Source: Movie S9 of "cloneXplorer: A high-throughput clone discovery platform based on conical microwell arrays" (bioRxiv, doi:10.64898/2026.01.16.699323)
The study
The authors build an instrument that images arrays of conical microwells over days, follows small numbers of cells in each microwell, and picks out chosen clones. One test uses T cells from OT-1 mice, whose receptor recognises the ovalbumin peptide SIINFEKL.

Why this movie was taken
It accompanies the cytokine detection tests. By its caption, it shows co-cultures of OT-1 mouse T cells (expanded beforehand with anti-CD3/CD28 beads) and MC38-ova, mouse colon cancer cells made to overexpress ovalbumin. MC38 is normally adherent; the microwell walls carry an anti-adherence coating. Single brightfield field, no fluorescent marker; the two cell types are not labelled. Each pale disc in the dark honeycomb is one microwell (design: bottom 65 µm wide, centres 130 µm apart). Wells are loaded at random, so starting numbers differ. The printed clock runs from 0.1 to 126.6 h over 25 frames (about 5 h apart on average); a 200 µm scale label is partly cut off. Unsure: the text describes about 2 days of secretion imaging for this experiment, shorter than this clock; identification rests on caption and file order.

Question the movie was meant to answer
How do the cells in individual microwells look and behave over time in co-culture?

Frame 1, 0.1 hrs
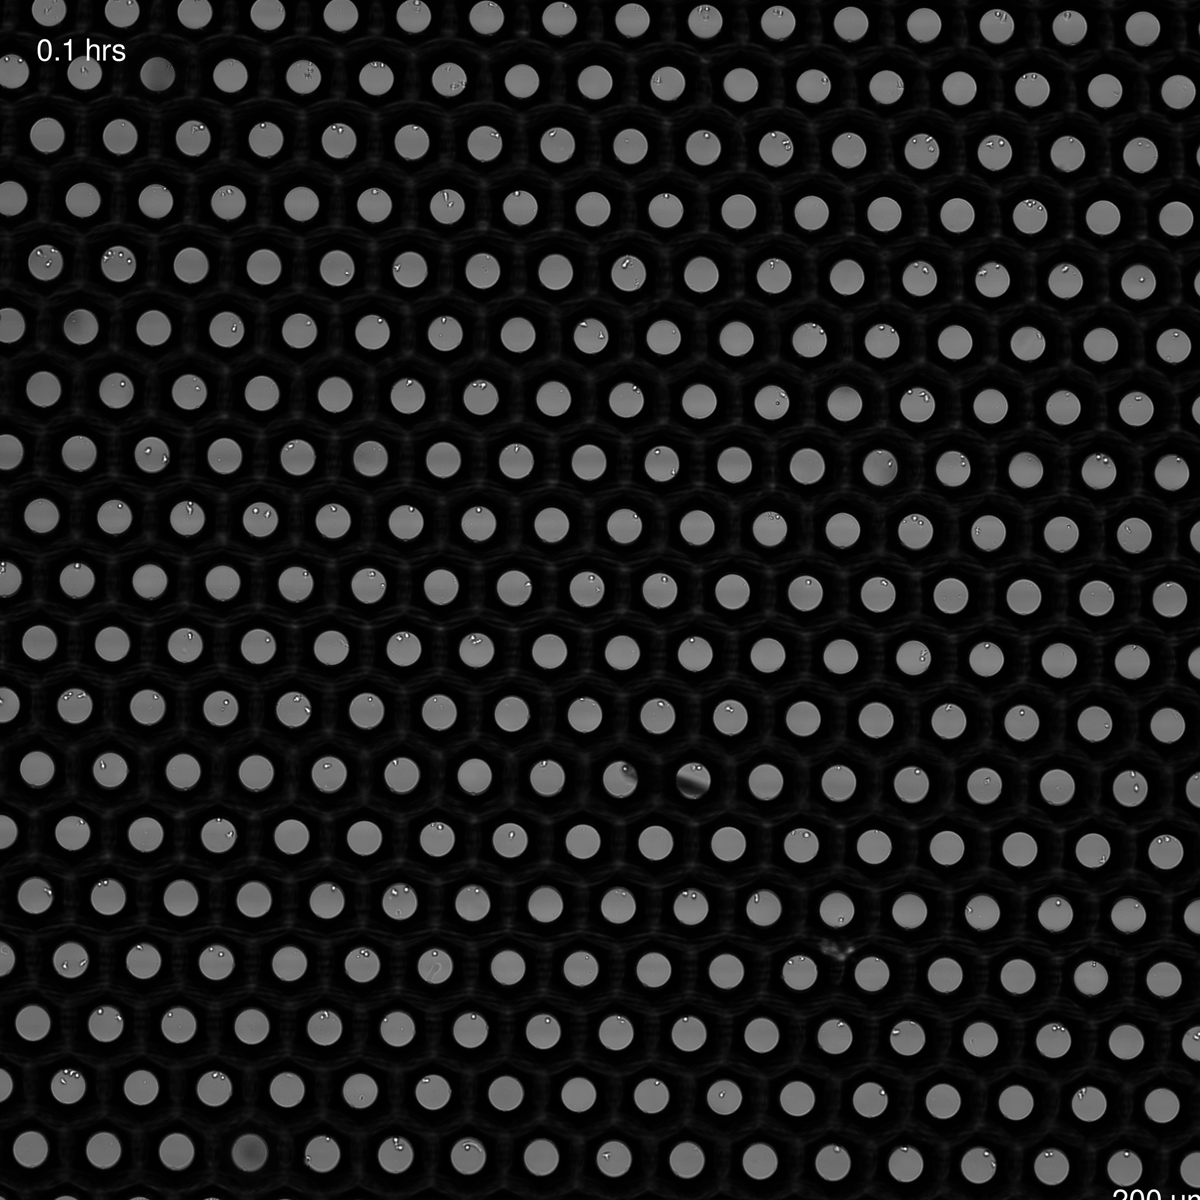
Each microwell is a tiny closed co-culture in which a few OT-1 T cells may share a floor with a few MC38-ova tumour cells. OT-1 cells are CD8 T cells whose receptor binds SIINFEKL held on the MHC class I molecule H-2Kb. MC38 comes from a mouse strain carrying H-2Kb, so ovalbumin-expressing cells should display that target. In other work, recognition makes the T cell stop, form a synapse, deliver perforin and granzymes, secrete cytokines such as IFN-γ, and often divide. Tumour cells that escape can proliferate, and because the coating denies them adhesion, they would probably grow as loose clumps or spheroids. The movie therefore tests how each small starting population fares: growth, persistence or death.

At 0.1 h the cells are newly loaded and no outcome is visible. Many wells look empty, while others hold one to several separate, refractile cells roughly 10 µm across. Many of these are round, as expected of freshly suspended cells, but some already have a tail or an elongated body, which hints at polarised, motile lymphocytes. Size and shape do not securely separate T cells from tumour cells here, so some wells may lack one partner. Cells lie toward the same side in nearly all wells, which suggests settling or tilt, so neighbouring cells are not yet evidence of antigen recognition.

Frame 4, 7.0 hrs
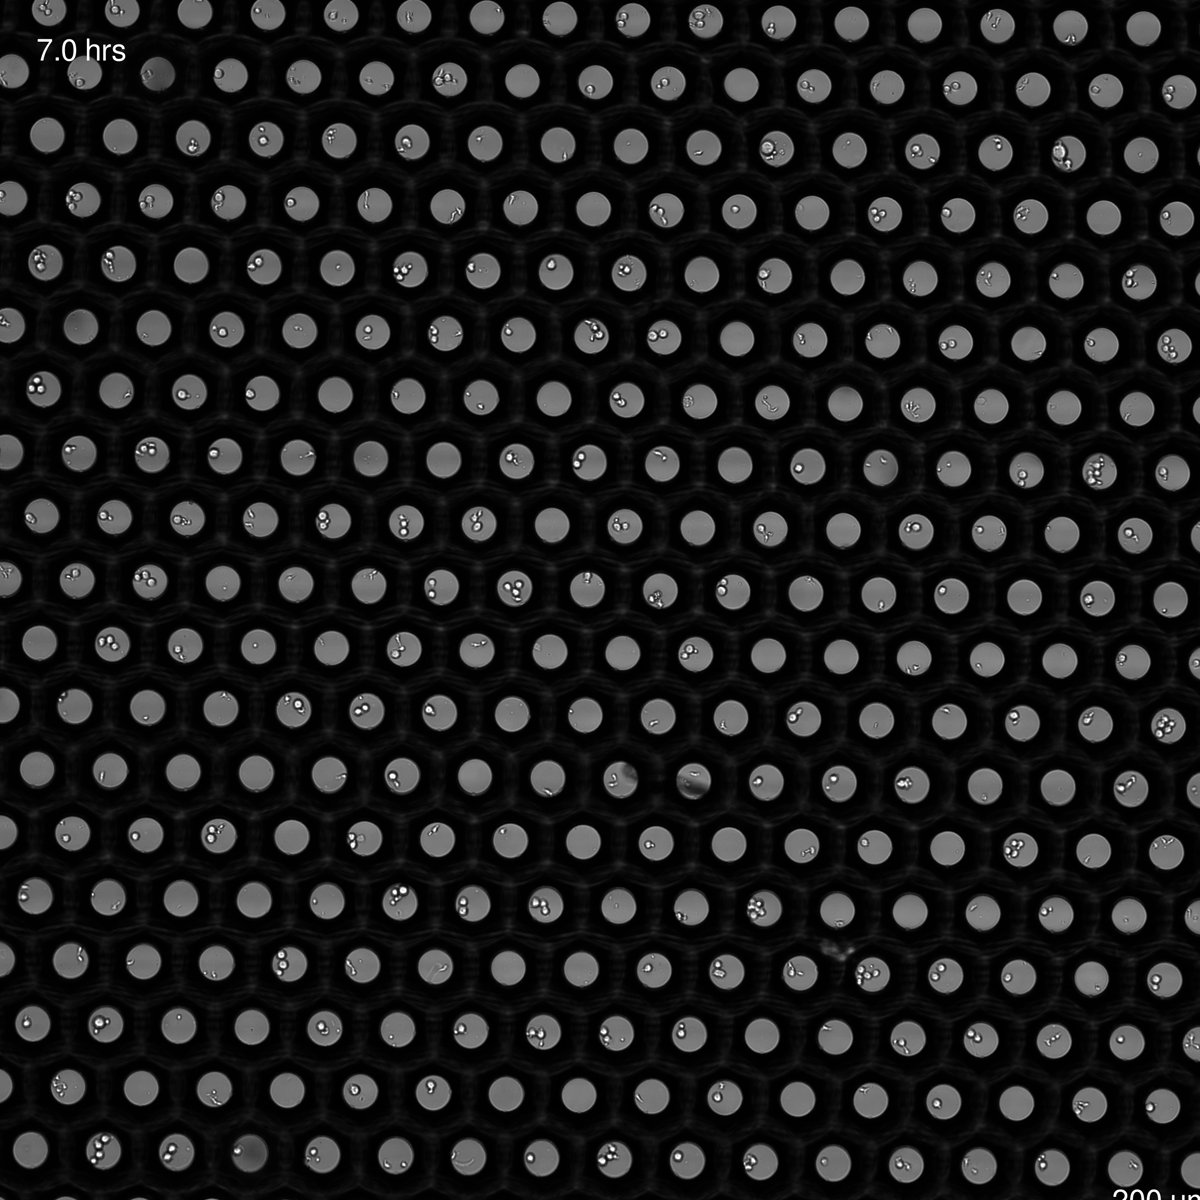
The co-cultures now seem to contain both partners. By 2.1 h, larger, round, bright cells (roughly 15 µm) have appeared in many wells, including about half of those that looked empty at 0.1 h. Division cannot populate empty wells, so a second cell load, or late settling, probably brought them in. The earlier, smaller cells were therefore probably mostly OT-1 T cells, and the newcomers MC38-ova, kept round because they cannot spread on the coated walls.

The small cells are already elongated by 2.1 h, and up to 7 h they keep bending and changing position within their wells. This fits amoeboid crawling by activated T cells, driven by actin at the front and myosin contraction at the rear. The large cells stay round. Between 2.1 and 2.9 h they shift together by about 13 µm toward one side of their wells, which fits passive sliding as the plate was moved or tilted rather than crawling; afterwards they move much less. In some wells small cells lie against large ones; such contacts could allow antigen scanning, but synapse formation is not shown. Where several large cells share a well, they gather into loose groups. I see no clear killing or proliferation yet.

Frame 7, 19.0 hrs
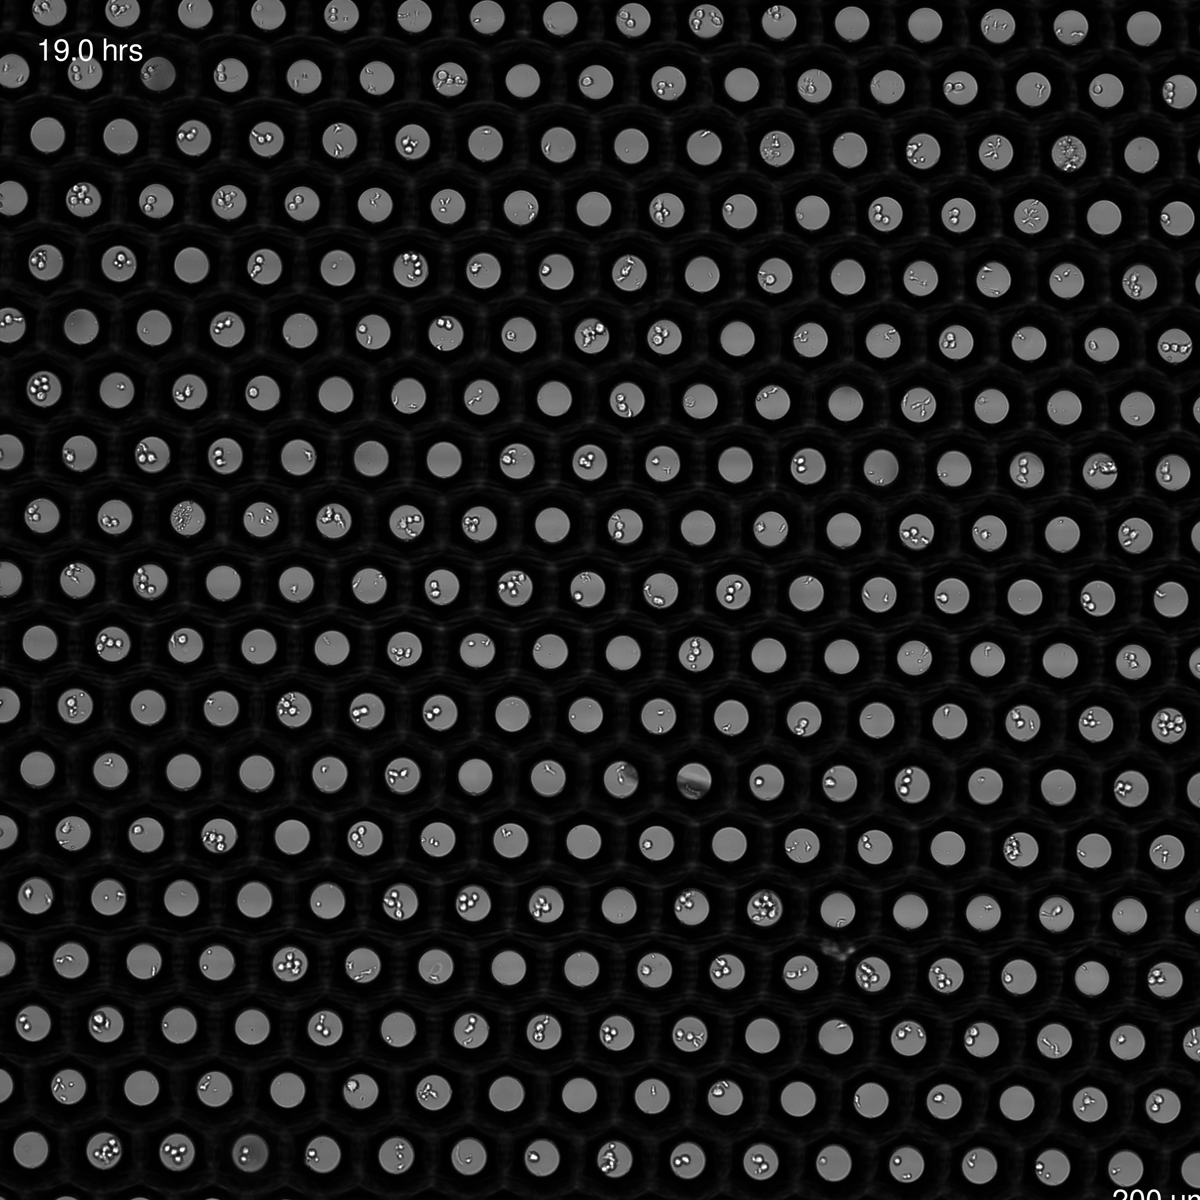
Both populations now seem to be multiplying, while a few wells show what is probably the first cell death. In several wells the large round cells, probably MC38-ova, rise gradually from one to two or from two to three or four. Most empty wells stay empty, which favours division over new arrivals. The daughters stay grouped, as expected when cells cannot spread on the coating. Small motile cells also increase in some wells that lack large cells, so T cell division there probably draws on earlier bead stimulation rather than antigen.

In three wells in the upper half of the array, large cells break into granular fragments between 11 and 19 h. Two of these wells held an unusually large cell, about 20 µm across, from 2.1 h onward, so its size was not a new sign of dying. In a fourth well near the far end of the array, a lone large cell that small cells had touched since loading is reduced to fragments at 19 h, while the small cells remain intact. Small cells lay beside the large ones in all four wells, so killing by perforin and granzymes could explain the losses, but spontaneous death is also possible. Elsewhere, small cells touch large ones that persist. In another study single OT-1 contacts were often survived by ovalbumin-bearing targets (PMC8410835).

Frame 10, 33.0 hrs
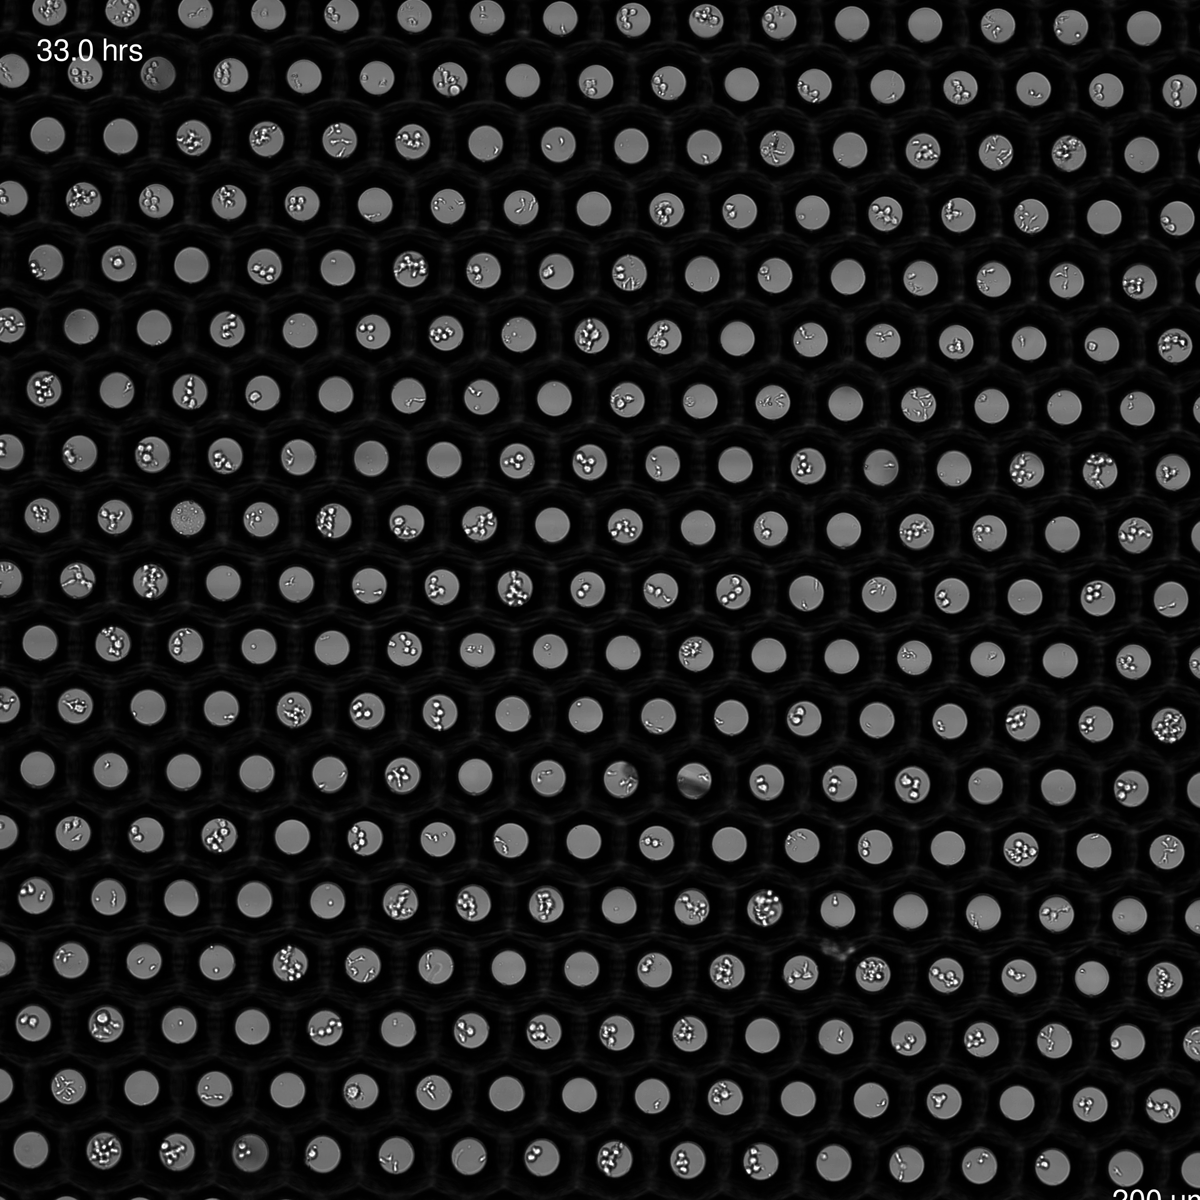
Proliferation now dominates the array, and most wells that held large, probably MC38-ova, cells contain more cells than at 19 h. Single cells become pairs, and crowded wells fill much of their floor with loose clusters. Empty wells mostly stay empty, again favouring division. In two wells a lone large cell enlarges and is later replaced by two, as expected if cells grow through the cycle before dividing, so enlargement alone is not a sign of dying.

Small, elongated cells also multiply in some wells lacking large ones, from about two to four or five, probably still driven by earlier bead stimulation. Elsewhere, small cells mingle with enlarging clusters, so any killing there has not kept pace with growth.

A few mixed wells behave differently. In two, a lone large cell with small cells beside it loses its bright, dense look, one between 19 and 23 h and one between 23 and 27 h, leaving a pale disc or ring while the small cells keep crawling. In the well that fragmented at 19 h near the far end of the array, only small cells remain. These fit T cell killing. However, a lone large cell with no crawling partner also turns granular and falls apart by 27–33 h, so spontaneous death occurs too. Of the three upper wells with fragments, one remains granular while two show intact cells, suggesting that survivors persisted.

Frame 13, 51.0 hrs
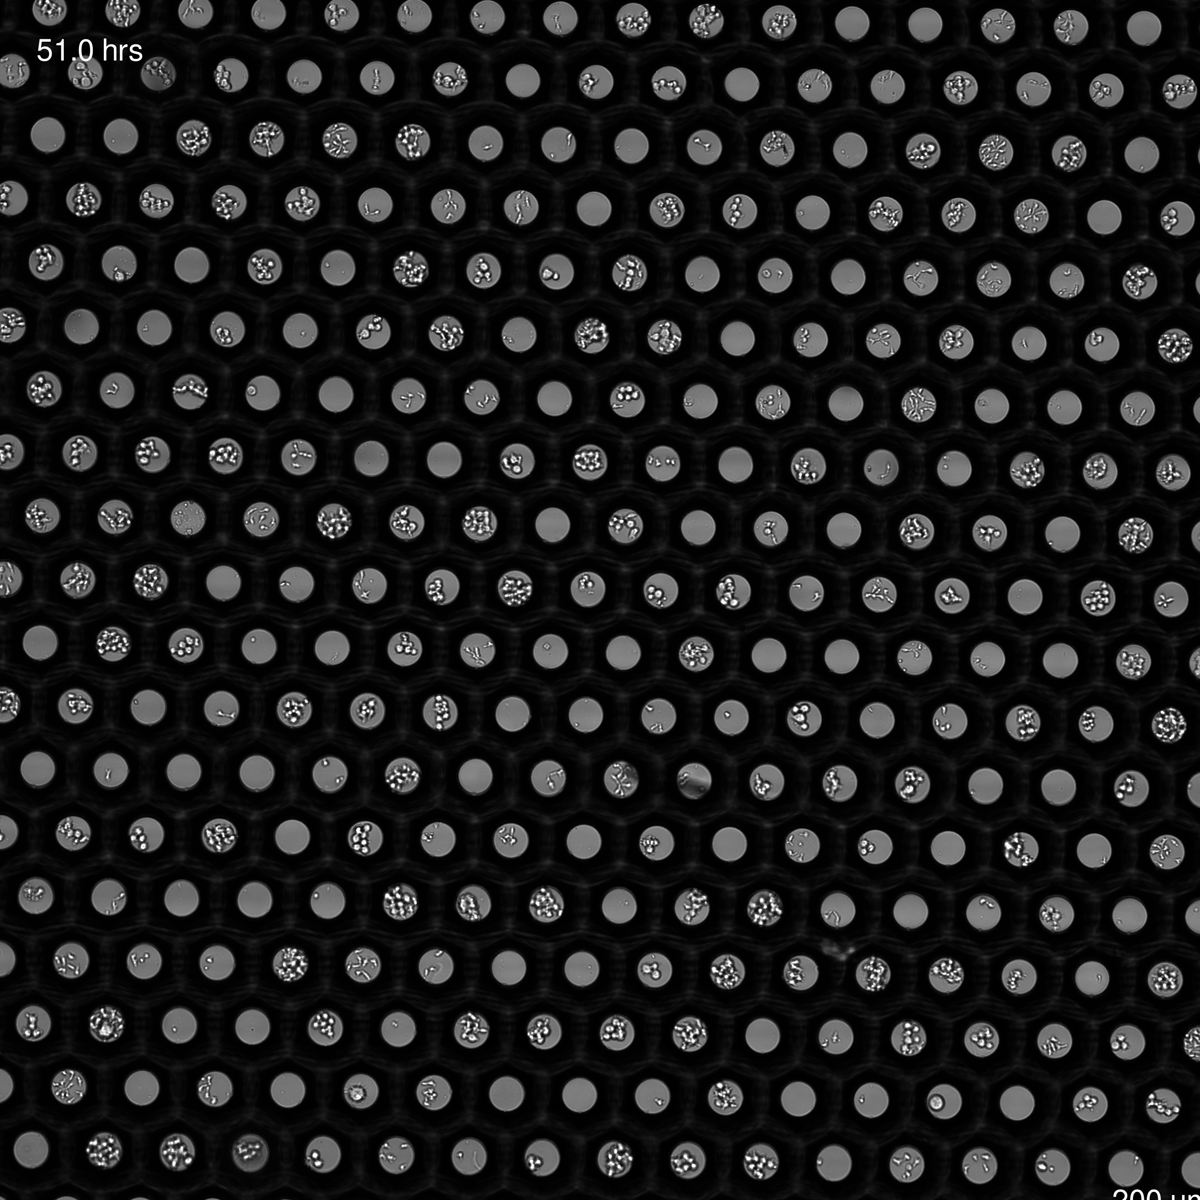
Proliferation continues, but the wells are diverging. Clusters of probable MC38-ova cells now cover most of the floor in many wells and remain lumpy, with separate round outlines, so they are still loose aggregates rather than compact spheroids. As cells stack, counts become less reliable. Small motile cells also expand without large partners: in one well beside the granular one, about four become roughly eight elongated cells spread along the floor. Such spacing fits motile T cells, whereas the large cells stay clumped.

Other wells stall or decline. In one mixed well near the top of the array, the large cells break down between 39 and 45 h with elongated small cells pressed against them; by 51 h only small cells and granular debris remain. That is a strong candidate for T cell killing, though brightfield shows no lytic signal. One lone large cell fails to divide over 18 h and fades to a dim ring, probably losing its dense cytoplasm as it dies. It has no obvious small neighbour, so this death is probably spontaneous. A nearby cluster shrinks from about five or six cells to about four, by death or stacking. The well of granular debris shows no regrowth. Many mixed clusters keep growing, so any killing remains slower than division there.

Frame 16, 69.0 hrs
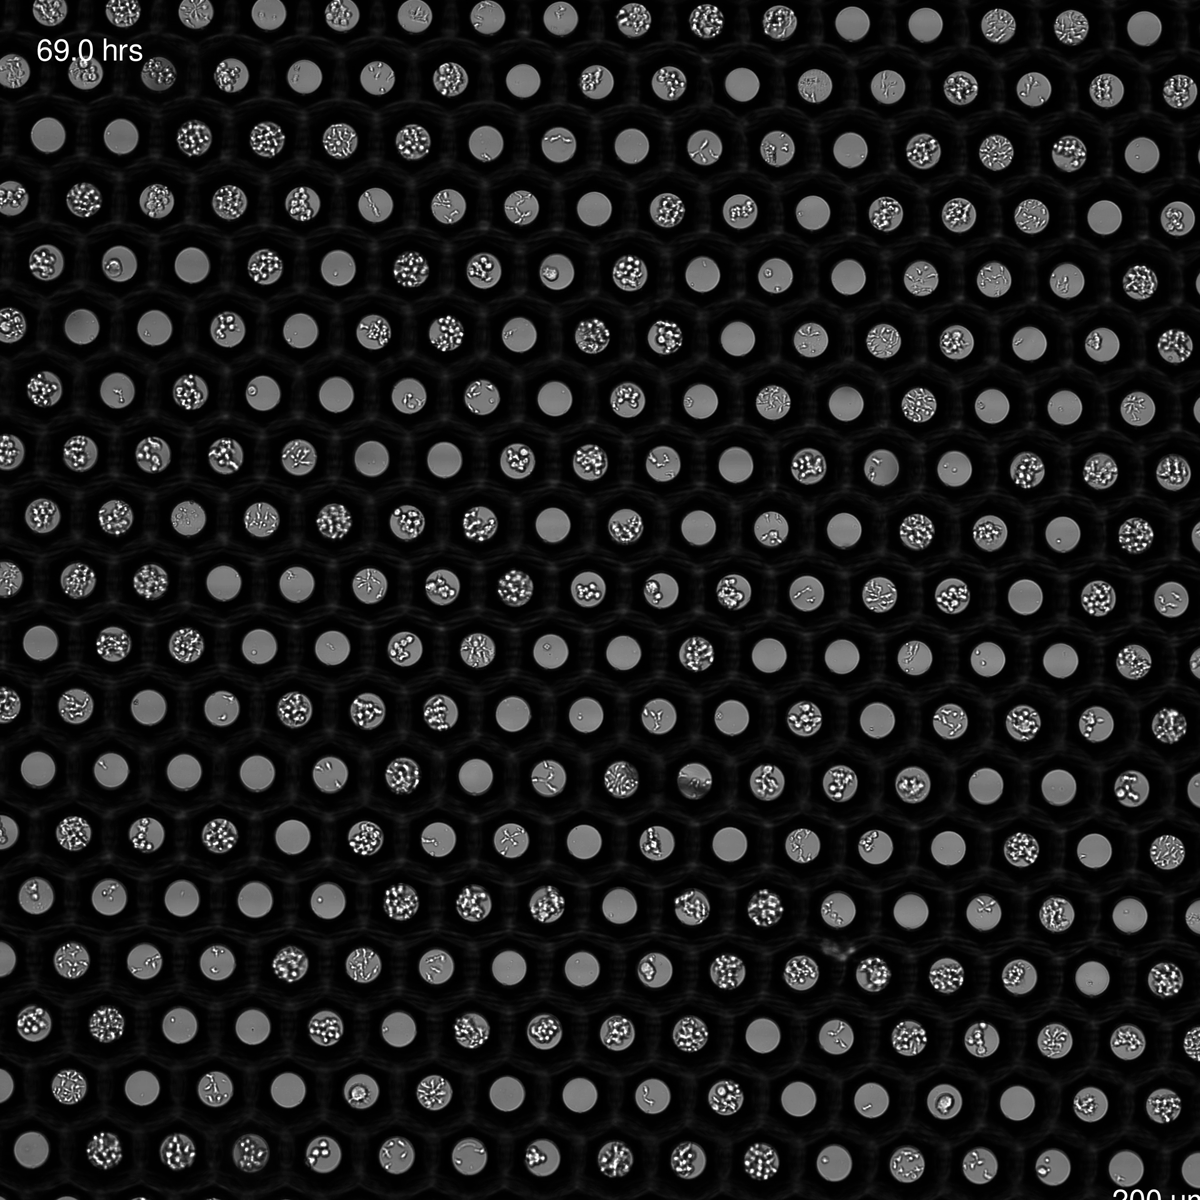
Both populations are still expanding, and the gap between dividing and arrested wells is widening. In several wells with no obvious large cell, about four to six elongated cells become around eight to twelve, some lying like spokes around the centre, while a few single crawling cells stay single. Proliferative capacity therefore seems to vary among the probable OT-1 cells; in other OT-1 cultures, division fate is set clone by clone (PMC5121331). Some apparently stalled wells are different: their round bodies are only about 4–6 µm across and never elongate, so they are probably beads, debris or dead cells.

In two mixed wells toward the left side of the array, small cells replace large ones. One giant cell, ringed by multiplying small cells at 51 and 57 h, is no longer visible by 63 h, and small cells fill its place. In the other, a mixed cluster loses its large cells between 57 and 69 h and leaves elongated ones. Killing is a plausible cause. Large-cell clusters grow elsewhere: one of about six cells becomes a crowded mass, through tumour division or T cells multiplying inside it. A few lone large cells enlarge without dividing. One already granular cluster dwindles to a few small bodies, probably by death. I see no array-wide tumour clearance.

